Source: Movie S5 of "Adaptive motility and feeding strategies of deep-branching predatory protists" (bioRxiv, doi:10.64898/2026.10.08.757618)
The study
The authors film and track excavates, single-celled protists with two flagella and a ventral feeding groove, grown in batch culture with the bacteria they eat. They compare species, including the freshwater Reclinomonas americana, which has attached cells in a case (lorica) and swimming swarmer cells.

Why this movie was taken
It is part of the basic description of how R. americana behaves, and a matching figure panel shows a swarmer cell in the bulk fluid at 0.14 s intervals. The strain is BTAS1C, with no treatment stated. It is a high-speed, label-free movie, apparently bright-field, so grey levels are optical contrast and not a marker. Cultures also contain bacteria; nothing in the frame shown is labelled by name. The file opens with a title card bearing a drawing, followed by a single panel with a clock in ms (700 ms in the last frame) and a 10 µm scale bar. The recording frame rate and objective for this movie are not stated.

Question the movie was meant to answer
How does an R. americana cell move when it is swimming away from surfaces, and what path does it follow?

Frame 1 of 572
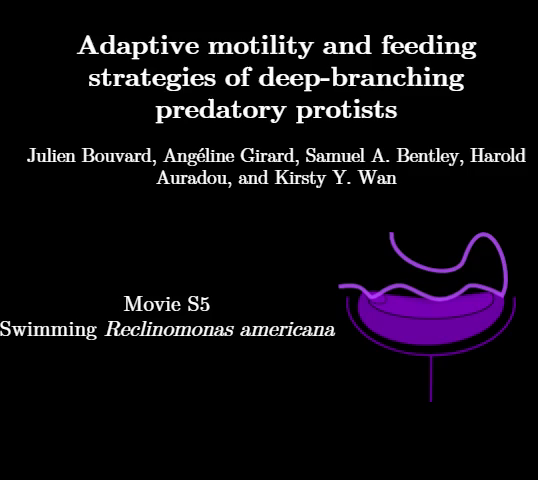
Reclinomonas americana is a freshwater jakobid, a small excavate flagellate that eats bacteria and works with two flagella and a ventral groove. The drawing on this opening card shows an attached feeding cell. It sits in a cup-like lorica on a stalk, and both flagella arise at one end of the groove; one arches free of the body while the other runs along the groove in waves. In jakobids generally, the posterior flagellum carries a vane and beats within the groove, drawing water and bacteria through it to be engulfed. Dynein motors sliding the axonemal microtubules power both flagella.

A swarmer has no lorica or stalk to hold it, so the same beating that pumps water past an anchored cell should instead push the cell through it. At this size viscosity dominates and coasting is negligible, so the path records the beat almost directly. An asymmetric beat would probably make the body roll and trace a helix, though a straight or irregular path is also possible. The movie tests this in a cell away from surfaces, whose drag and attachment would alter its motion.

No live cell is visible yet, so its swimming state, speed and flagellar beat remain unknown.

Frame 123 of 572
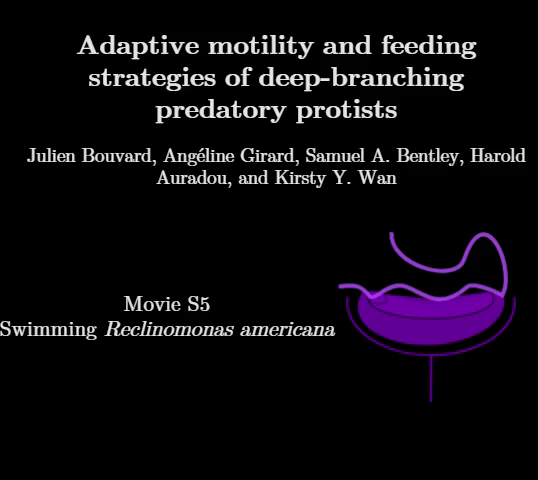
No living cell has appeared yet, so the swarmer's speed, path and beat are still unknown. The drawn flagella and groove keep exactly the same shape, and the slight dimming belongs to the card fading out, so no beat has been shown over this interval.

The card is titled as swimming but draws the stalked, loricate form, so its flagellar posture should not be assumed for the swarmer. A free cell may hold its two flagella differently and may or may not keep feeding currents running through the groove. When the cell appears, the informative signs will be which end leads, whether the body turns about its long axis, and whether the path wobbles in step with that turning.

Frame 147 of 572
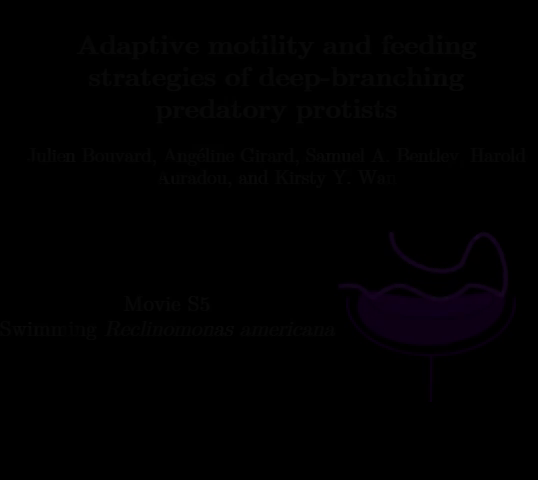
The swarmer has still not appeared, so this interval adds nothing about how the living cell swims. The drawn cell keeps its flagella, groove, lorica and stalk in fixed positions while the card fades almost to black; the fade is editing, with no beat or loss of structure behind it.

One point matters for reading the live footage to come. The recording's clock runs only to about 700 ms, so it will sample a brief stretch of swimming. Flagella of many small protists beat at tens of cycles per second, so that window could hold many beats and perhaps a few body turns, enough to test for a helical path. It would be too short to show how often a swarmer changes course, or how it settles and builds a lorica.

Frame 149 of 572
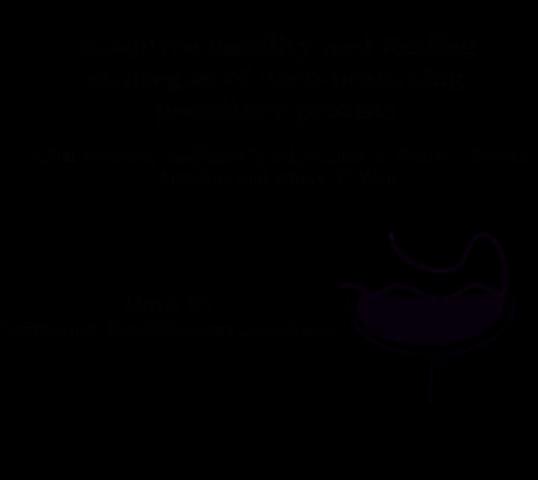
The swarmer is still not in view, so its swimming remains unobserved. The drawn cell holds its two flagella, groove, lorica and stalk in the same places as the card fades almost to black, and the broken edges along the lorica and groove come from video compression, not from a cell leaving its case or a flagellum moving.

The drawing therefore says nothing about how an attached cell gives rise to a swimming one. That transition cannot be inferred from the fade, and the coming footage, which is meant to show a cell already free in the fluid, probably will not show it either. What it can test is how a cell without a stalk turns its flagellar beat into forward motion and rotation.

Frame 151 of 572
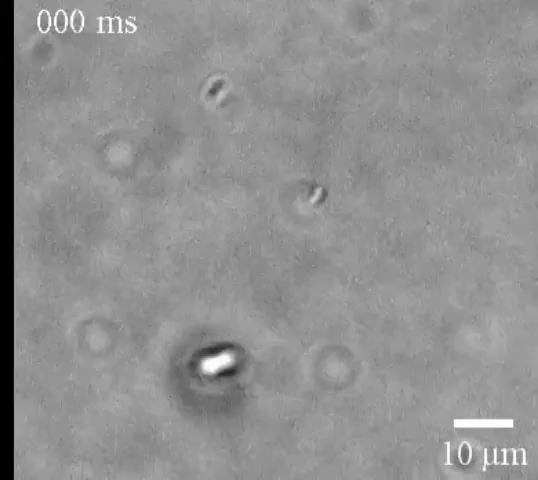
The living cell now comes into view at the clock's zero, probably the swarmer: a compact, elongated body roughly 8-10 µm long including its dark rim, far larger than the bacteria-like bodies around it. It shows no lorica or stalk, as expected of a free cell, although thin structures could be lost in bright-field. Its intensely bright core is probably the cytoplasm acting as a small lens, since it refracts more than water. The broad, soft shadow beneath one flank is much blurrier than the cell's own rim and is probably a separate object far out of focus, so it says little about the cell's tilt.

Neither flagellum can be made out, so which end is anterior, where the groove faces and whether the flagella are beating all remain open. The smaller bodies nearby, some sharp and rod-like and others blurred into rings, are probably bacteria at different depths. That spread of depths fits a cell in bulk fluid, though it does not prove it. One instant gives an orientation but no motion, so speed and path await the next frames.

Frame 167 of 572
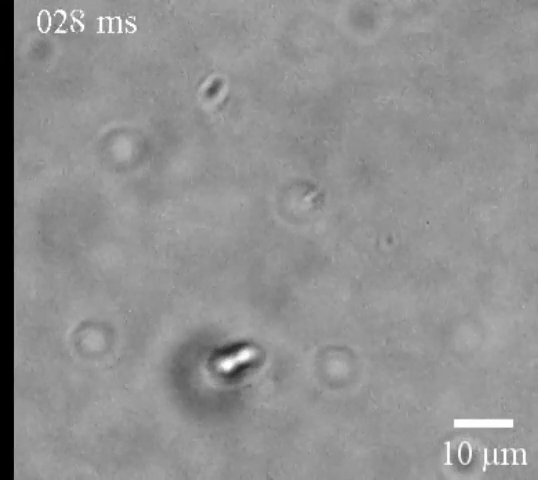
The swarmer is swimming under its own power, and its advance comes in pushes instead of a glide. Its body gains about 3 µm in 28 ms, roughly 100 µm/s in the focal plane and over ten body lengths per second. Forward progress nevertheless stalls from about 17 to 23 ms, then resumes sharply. Around the stall the body swings about 1 µm to one side and back, and its long axis lies flatter near 15 ms and about 10° steeper near 25 ms. A cell this small cannot coast, so these stops and swings mean that flagellar force itself rises, falls and changes direction. Neighbouring, probably bacterial, bodies barely shift, so bulk flow is not carrying the cell. Neither flagellum is resolved, and which end is anterior remains unknown.

The body travels roughly lengthwise but somewhat oblique to its long axis, and the bright core becomes narrower and two-lobed. This could be the start of a roll that turns the groove or an uneven flank into view, but a change in depth or pitch could look the same. The interval is too short to establish a helix.

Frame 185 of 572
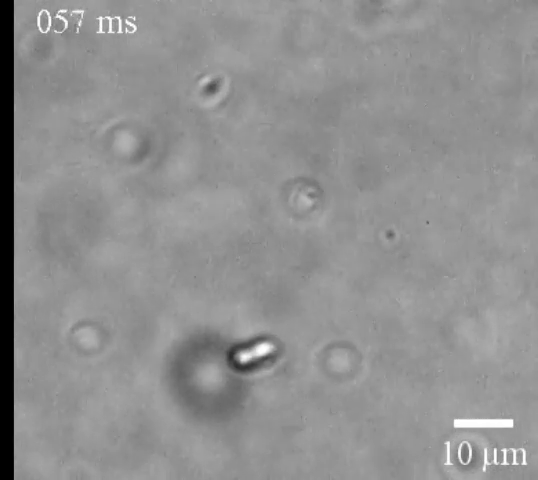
The swarmer keeps pushing forward in bursts, covering about 3 µm in 29 ms, or roughly 105 µm/s. It slips back a fraction of a micrometre between about 33 and 40 ms, gains about 2 µm by 50 ms, then stalls again until 57 ms, as expected of a body without inertia when flagellar force lapses or reverses within a beat. Its long axis rocks as well: flat near 35 ms, steep near 45 ms and flat again near 53 ms, by some 10-20°. That is a cycle just under 20 ms, or a little over 50 Hz. A flagellum beating once per cycle would probably cause this, its side force turning the light body back and forth, though body rolling could contribute.

The bright core stays elongated and two-lobed while the dark rim evens out, so rotation or a change in depth remains possible and no complete roll is shown. Neighbouring bodies share a slow drift of almost 1 µm, so flow adds a little to the motion. Relative to them, the swarmer still travels at an angle to its own axis, as expected of an asymmetric beat or helical swimming.

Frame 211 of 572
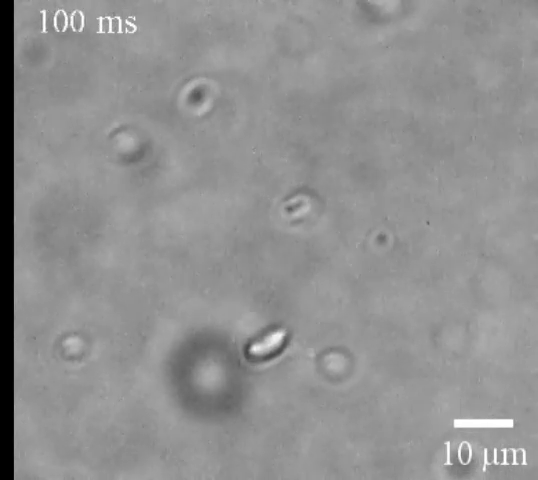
The swarmer probably swims with its anterior end leading, pulled at least in part by a flagellum beating beside and ahead of the body. A thin filament is now briefly resolved at the leading end. At 80 ms it reaches obliquely outward, and at 84 ms it is bent and swept farther to the side, about 7 µm long. It is probably the anterior flagellum, though the posterior one cannot be excluded.

The body slips back slightly from 80 to 84 ms, surges about 1.5 µm forward and over 1 µm sideways by 93 ms, then slips back over half a micrometre by 97 ms. This fits alternating recovery and power strokes: without inertia, each reversal of flagellar force appears at once in the body. Similar stalls near 68 and 82 ms put the bursts about 15 ms apart.

Net progress is only about 2.7 µm in 43 ms (63 µm/s), partly because several neighbours drift the opposite way. The body still rocks, but no complete roll or helix is shown.

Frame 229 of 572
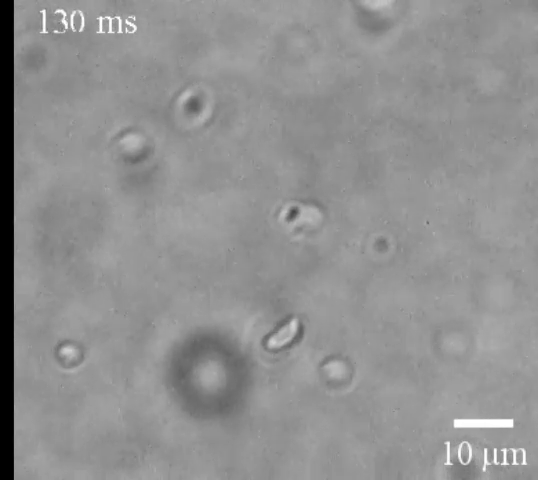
The swarmer swims with two rhythms superimposed, which is what two flagella beating at different rates would produce. It gains about 3 µm in 30 ms (roughly 100 µm/s), and more relative to several neighbours that drift against it. Its surges end in stalls or slips of up to half a micrometre near 97, 111 and 127 ms, continuing a spacing of about 15 ms (near 67 Hz) that runs back to the first frames. The long axis is flat near 98 and 113 ms and steep near 105 and 121 ms, but over the 130 ms so far its rocking averages nearer 20 ms per cycle (about 50 Hz). One flagellum could therefore rock the body while the other sets the surges; neither beat can be followed here, so a single flagellum with a complex stroke is not excluded.

One flank is nicked at 120 ms and flat by 130 ms, making the body bean-like. This may be the ventral groove turning into profile through a partial roll, but a focus change could contribute. Only faint traces near the body hint at flagella, and no full turn or helix is shown.

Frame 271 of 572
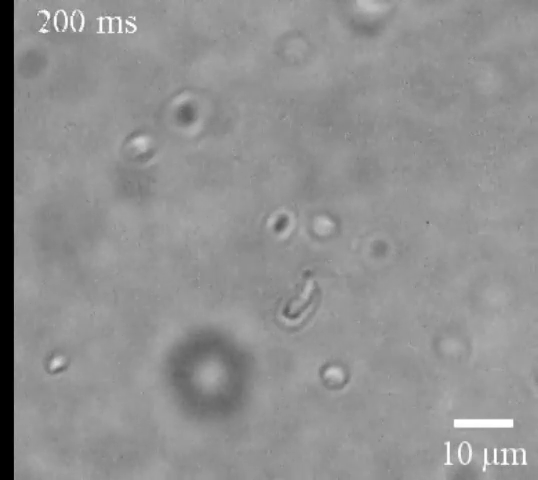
The swarmer keeps swimming at an almost unchanged mean pace while it probably rolls and changes depth together, as a helical swimmer would. It covers about 7 µm in 70 ms (roughly 100 µm/s), and its course has turned by about 40° since the first 60 ms. The track also leans sideways around 153 and 178 ms between more forward stretches. The body axis ends 10-20° steeper, so the cell is turning as well as rocking.

Its bright core fades by 153 ms, returns as a ridge along one flank by 165-178 ms, then gives way to a dark line inside a bright rim. Such inverted contrast suggests movement through the focal plane, while the slimmer, slightly curved outline suggests a partial roll; tilt could mimic it. The 120 ms nick is therefore weak evidence for the groove. A dark hook at the leading end near 156 ms and a dark knob there at 200 ms may be a flagellum seen partly end-on.

Two nearby, probably bacterial, bodies separate by about 4 µm, too far for Brownian motion, so they may be swimming or moved by flow.

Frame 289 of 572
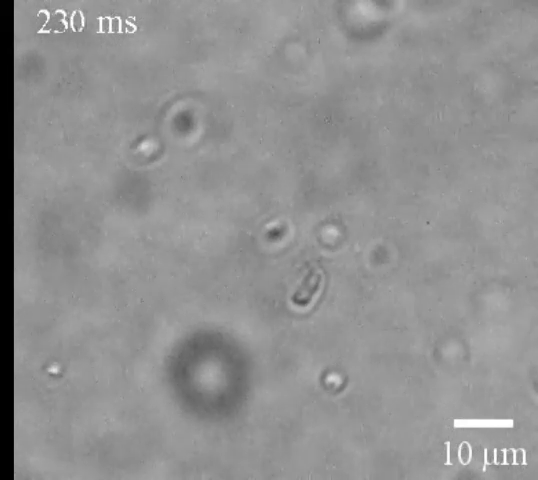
The swarmer is still swimming in surges, and the process at its leading end now appears to keep time with the body's rocking. That end shows a dark spot at 200 ms, a thin hooked thread at 210 ms, only a fleck near 218 ms, and a dark process again near 222-224 ms, about 21 ms after the first. The axis is steep near 206 ms, flat near 217 ms and steep again near 228 ms, the same period. This recurrence at one end strengthens the anterior-flagellum reading and suggests that its side force rocks the body, although the full waveform is not resolved.

The body gains about 1.5 µm by 210 ms, slips back about half a micrometre and stalls until 218 ms, then gains about 1.5 µm by 227 ms. These stalls recur every 15-16 ms, faster than the rocking, so a second force, perhaps from the posterior flagellum, probably contributes to thrust. Net progress is about 2.2-2.8 µm (75-90 µm/s), or just over 3 µm relative to several neighbours drifting against it.

The body looks broader from 205 ms and keeps its bright rim, so a partial roll is possible, but no full turn or helix is shown.

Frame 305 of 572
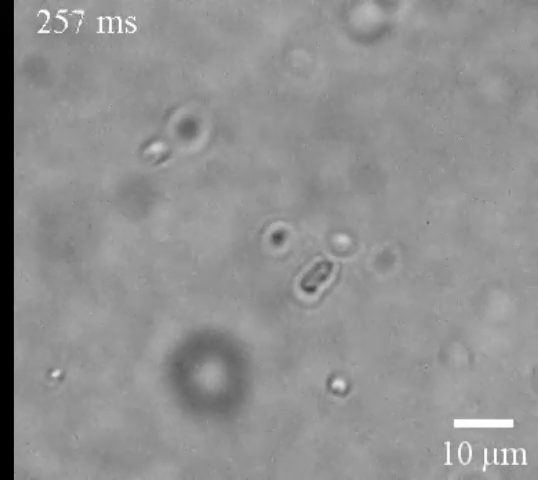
The swarmer repeats its slip-and-surge cycle while the leading process comes round once more. It slips back and sideways by almost 1 µm by 235 ms, barely moves until 239 ms, then advances through 257 ms. Its axis is flatter at 235 ms, steepest near 249 ms and some 20° flatter again by 257 ms, a cycle near 20 ms. The last swing comes during forward progress, so rocking and thrust are not tightly locked, as two flagella with separate rhythms would give. Net gain is about 2.5 µm (roughly 90 µm/s).

A dark dot lies ahead of the leading end at 243 ms, about 21 ms after the last such spot, followed by fine threads there at 249-251 ms, probably the anterior flagellum changing orientation within one beat. The nearest body ahead, probably a bacterium, shifts about 1 µm more than its neighbours. It moves across the cell's path instead of toward it, so it may be swimming; the flagellum's current could also push it, and no capture is shown. The core shows two dark lobes within a bright rim, without a clear roll.

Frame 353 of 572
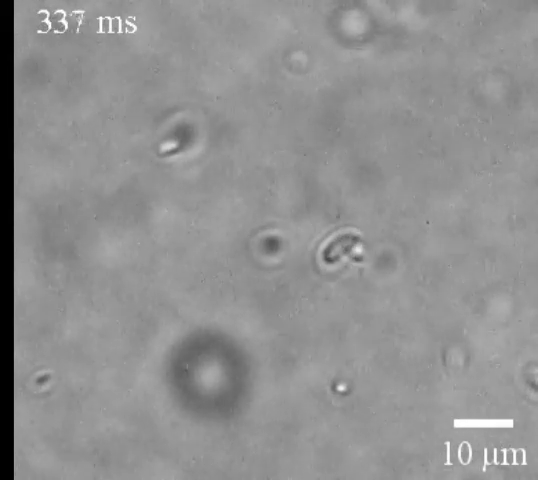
The swarmer meets the body ahead of it, probably a swimming bacterium, and the two overlap or touch at the cell's flank. That bacterium moves steadily about 3.5 µm while most neighbours barely move or drift differently. It had been travelling the same way before the cell reached it, so its own swimming could account for much of this; a flagellar current or contact could add to it. By 323-337 ms it sits in a notch on the flank, now sharper toward the focal plane. Overlap at slightly different depths remains possible, and no engulfment is shown.

The swarmer nets about 6 µm in 80 ms (roughly 80 µm/s). Its course bends by about 40° toward the bacterium's side, and its axis ends flatter. A dark spot reappears ahead of the leading end near 264, 285 and 306 ms, about 21 ms apart, in step with rocking near 47-50 Hz, as expected if this is the anterior flagellum beating once per rock. A dent shows on the flank below the bacterium before they meet, and the body curves into a bean as the notch opens. This is probably a partial roll bringing the groove into profile, although the bacterium's optics exaggerate it. The turn could come from contact or from part of a helix.

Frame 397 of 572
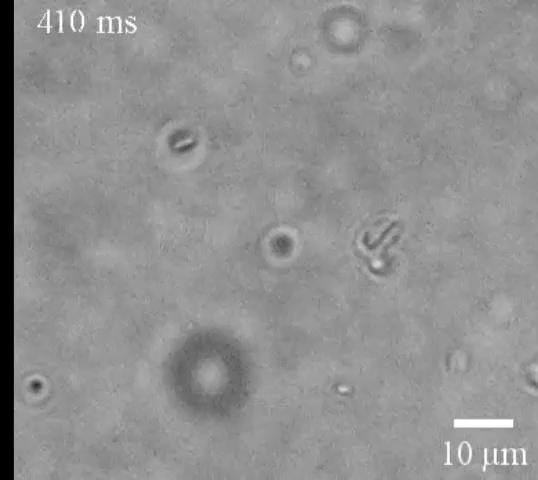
The swarmer runs past the probable bacterium instead of visibly swallowing it, and its ventral side may be turning into view. The bacterium begins near the leading end of the notched flank at 337 ms and lies beside the rear half by 398-410 ms, still outside the body. It is displaced about 3.5 µm, against about 2 µm or less for neighbours, but in the direction and at a pace similar to its earlier travel. Its own swimming may therefore explain the shift, with the cell simply overtaking it; dragging or a rearward groove current remain possible. No prey is drawn in.

The body nets roughly 6-7 µm in 73 ms (about 90 µm/s) and begins to veer away from the bacterium's side, reversing its earlier bend. Its outline breaks into a dark hooked line and, by 410 ms, a wavy strand near the bacterium. These could be groove margins or the posterior flagellum, exposed by a partial roll, though focus change could do the same. Alternating bends fit a helix without completing a turn.

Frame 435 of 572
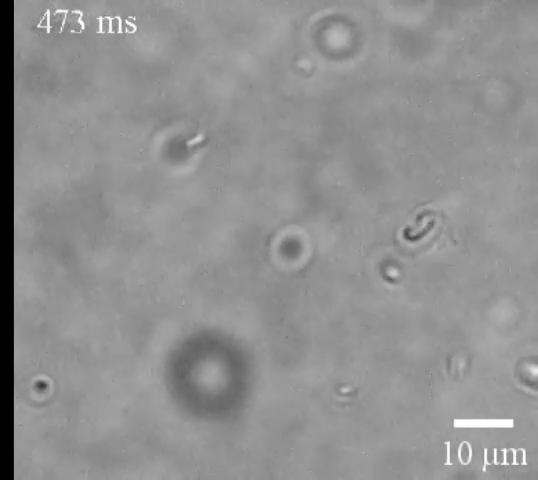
The swarmer pulls clear of the probable bacterium without taking it up. It advances about 6.5 µm in 63 ms (roughly 105 µm/s) while the bacterium moves just under 3 µm, still on its earlier heading. The bacterium is left behind the cell, outside it, so any contact was brief and it probably swims on its own; prey capture is not supported.

Progress remains uneven, with a surge between 453 and 463 ms and almost none in the next 10 ms. The body axis is steep near 430, 451 and 475 ms and flat near 442 and 466 ms, a cycle of about 21 ms with no sign of faster rocking hidden within it. Stalls in the advance come closer together, about 15 ms apart. Fine threads recur at the leading end, and faint ones trail the rear at 431 and 451 ms, possibly the posterior flagellum extending beyond the groove.

By 473 ms the body's dark contour is a compact C opening away from the bacterium, whereas the earlier notch faced it. This fits a partial roll, but a focus change could also contribute.

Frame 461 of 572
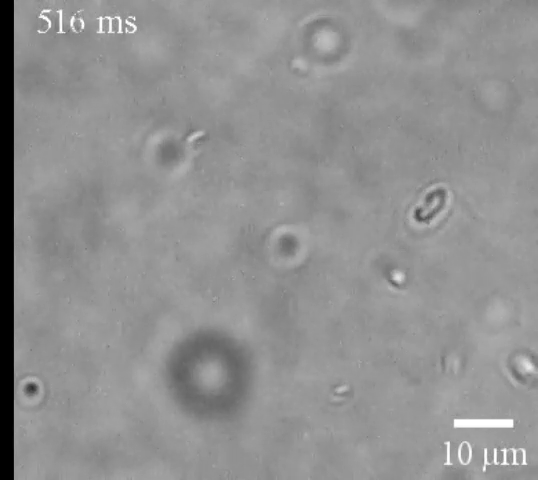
The swarmer keeps swimming on uneven thrust, now clear of the bacterium, while its side-to-side rocking outpaces any roll. It nets about 4 µm in 43 ms (roughly 95 µm/s), nearer 5 µm relative to most neighbours, which drift the other way. Steps of 1-2 µm alternate with brief sideways shifts, as expected if flagellar force changes within each beat. The axis is steep near 475, 494 and 517 ms and flat near 484 and 502 ms, so two rocking cycles of about 20 ms pass here.

The C-shaped contour keeps roughly the same open side at the start and end, apart from a brief loss of contrast at 489 ms. So any net roll here is probably small, and the 489 ms change fits a short tilt or depth excursion better than rotation, though compression may contribute. Fine threads appear intermittently beside the leading half, notably at 473 and 495 ms, about one rocking cycle apart, probably the beating anterior flagellum.

The bacterium shifts about 1 µm against the general drift even as the gap widens; its own swimming is the likelier cause, though wake flow could contribute.

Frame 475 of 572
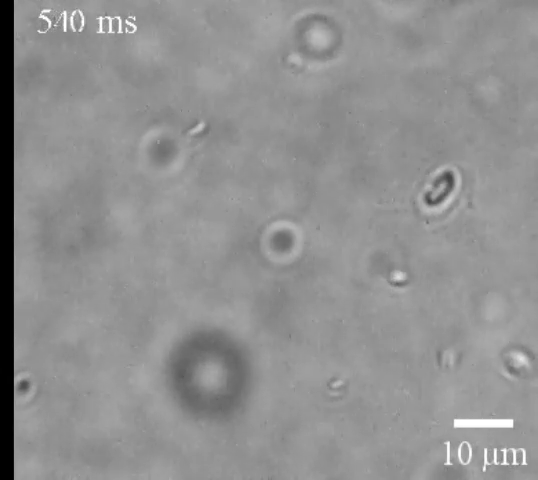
The swarmer completes about one more rocking cycle, and the flagellum's position suggests how its stroke turns the body. At 524 ms a dark process reaches ahead from the leading end while the body axis is becoming flat. By 528 ms the cell has slipped back and sideways almost 1 µm, then it surges about 1.5 µm between 531 and 537 ms as its axis steepens by about 20°. A thin oblique thread then lies out beside the leading flank. A flagellum sweeping rearward on one side, like a single oar, would pull the cell forward and swing its leading end away, as seen. These snapshots do not trace the whole stroke, and stalls near 527 and 543 ms again come about 15 ms apart, so the rocking stroke alone may not set the thrust.

The axis goes from steep to flat and back in just under 20 ms, matching earlier cycles. Net gain is about 3.3 µm (nearly 140 µm/s), but the interval ends just after a surge and overstates the mean pace. The contour partly closes at 537 ms, then reopens on the same side, opposite the flagellar traces, so a substantial net roll remains unsupported.

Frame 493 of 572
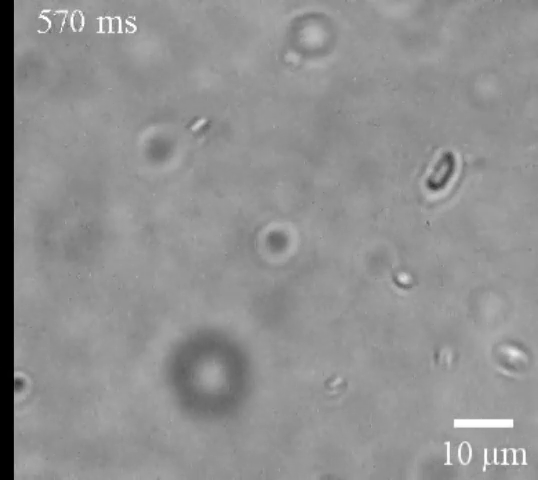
The swarmer keeps up its uneven swimming while zigzagging, as expected if a flagellum working to one side pushes the body sideways as well as forward. It slips back slightly until 545 ms, advances nearly 2 µm by 555 ms and stalls until 560 ms. It then shifts over 1 µm sideways by 565 ms and most of the way back by 570 ms, still gaining ground. Net gain is about 2.8 µm (roughly 95 µm/s). A faint thread and a dark trace appear beside the leading half at 560 and 570 ms, probably the flagellum at two stroke phases.

The axis steepens by almost 20° between 545 and 555 ms, then changes little despite the sideways jump, so rocking and side-slip are not rigidly coupled. The C-shaped contour becomes nearly closed from 550 ms and mostly stays so, longer than its earlier brief closure. A partial roll could turn the groove from profile, but tilt or focus remains possible.

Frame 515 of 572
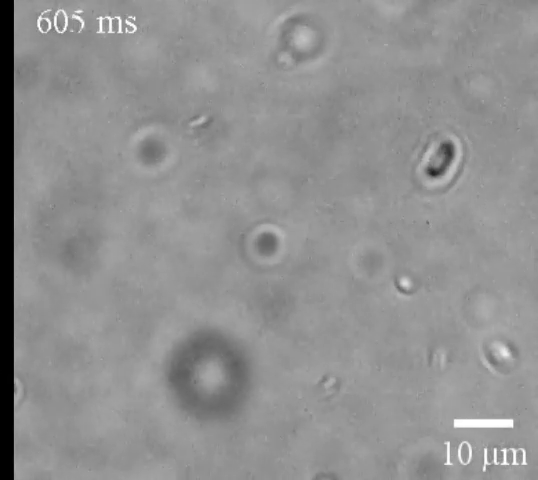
The swarmer goes through about two rocking cycles, the clearest sign so far that its turning is rhythmic. Its axis lies flat at 570 ms, steepens by 577 ms, flattens by 586 ms, is steep again at 596 ms and flat by 605 ms. That gives roughly 18-20 ms per cycle, or about 50-55 Hz, with no faster strong rocking between these extremes, and is what one flagellar beat per rock would produce.

Thrust remains uneven and does not share this rhythm exactly: the body creeps forward while shifting sideways and back until 590 ms, gains about 1 µm by 598 ms, then slips slightly after 600 ms. It nets only about 2 µm (near 55 µm/s), partly because the interval ends on a backward slip, and somewhat more relative to neighbours drifting sideways. A faint trace beside the leading half at 577 ms is probably the anterior flagellum.

The nearly closed contour pales again along its former open flank by 600-605 ms, so the earlier closure was more likely a tilt, focus change or small back-and-forth roll than progress through a full turn.

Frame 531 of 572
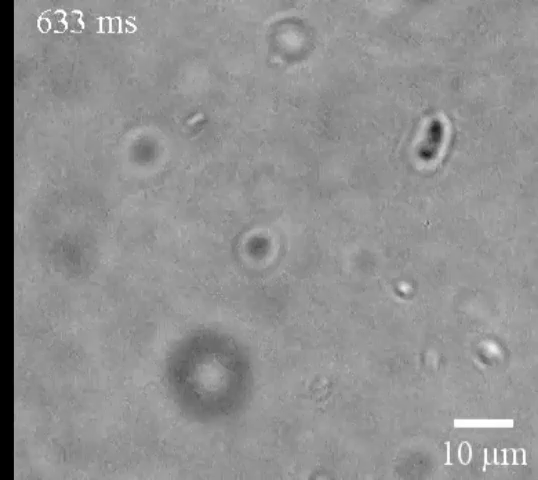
The swarmer runs through roughly one more rocking cycle, and its forward push again comes in bursts, as expected of propelling flagella whose force varies within each beat. It gains about 1.5 µm by 613 ms as its axis steepens, shifts sideways and stalls by 620 ms, then moves ahead again through 633 ms. The axis is flat at 605 ms, steep from 611 to 620 ms, flat near 629 ms and steepening again at 633 ms. That is a little over 20 ms per cycle, close to the earlier rhythm.

Net gain is about 3.3 µm (near 120 µm/s). Most neighbours drift about 1 µm sideways, so much of the cell's net sideways shift is probably flow, and its own course is nearly straight along its axis here. Faint traces beside the leading half at 620 ms may be flagellum. The dark contour stays weaker along the same flank as before, becoming two-lobed by 633 ms, so a substantial net roll remains unsupported.

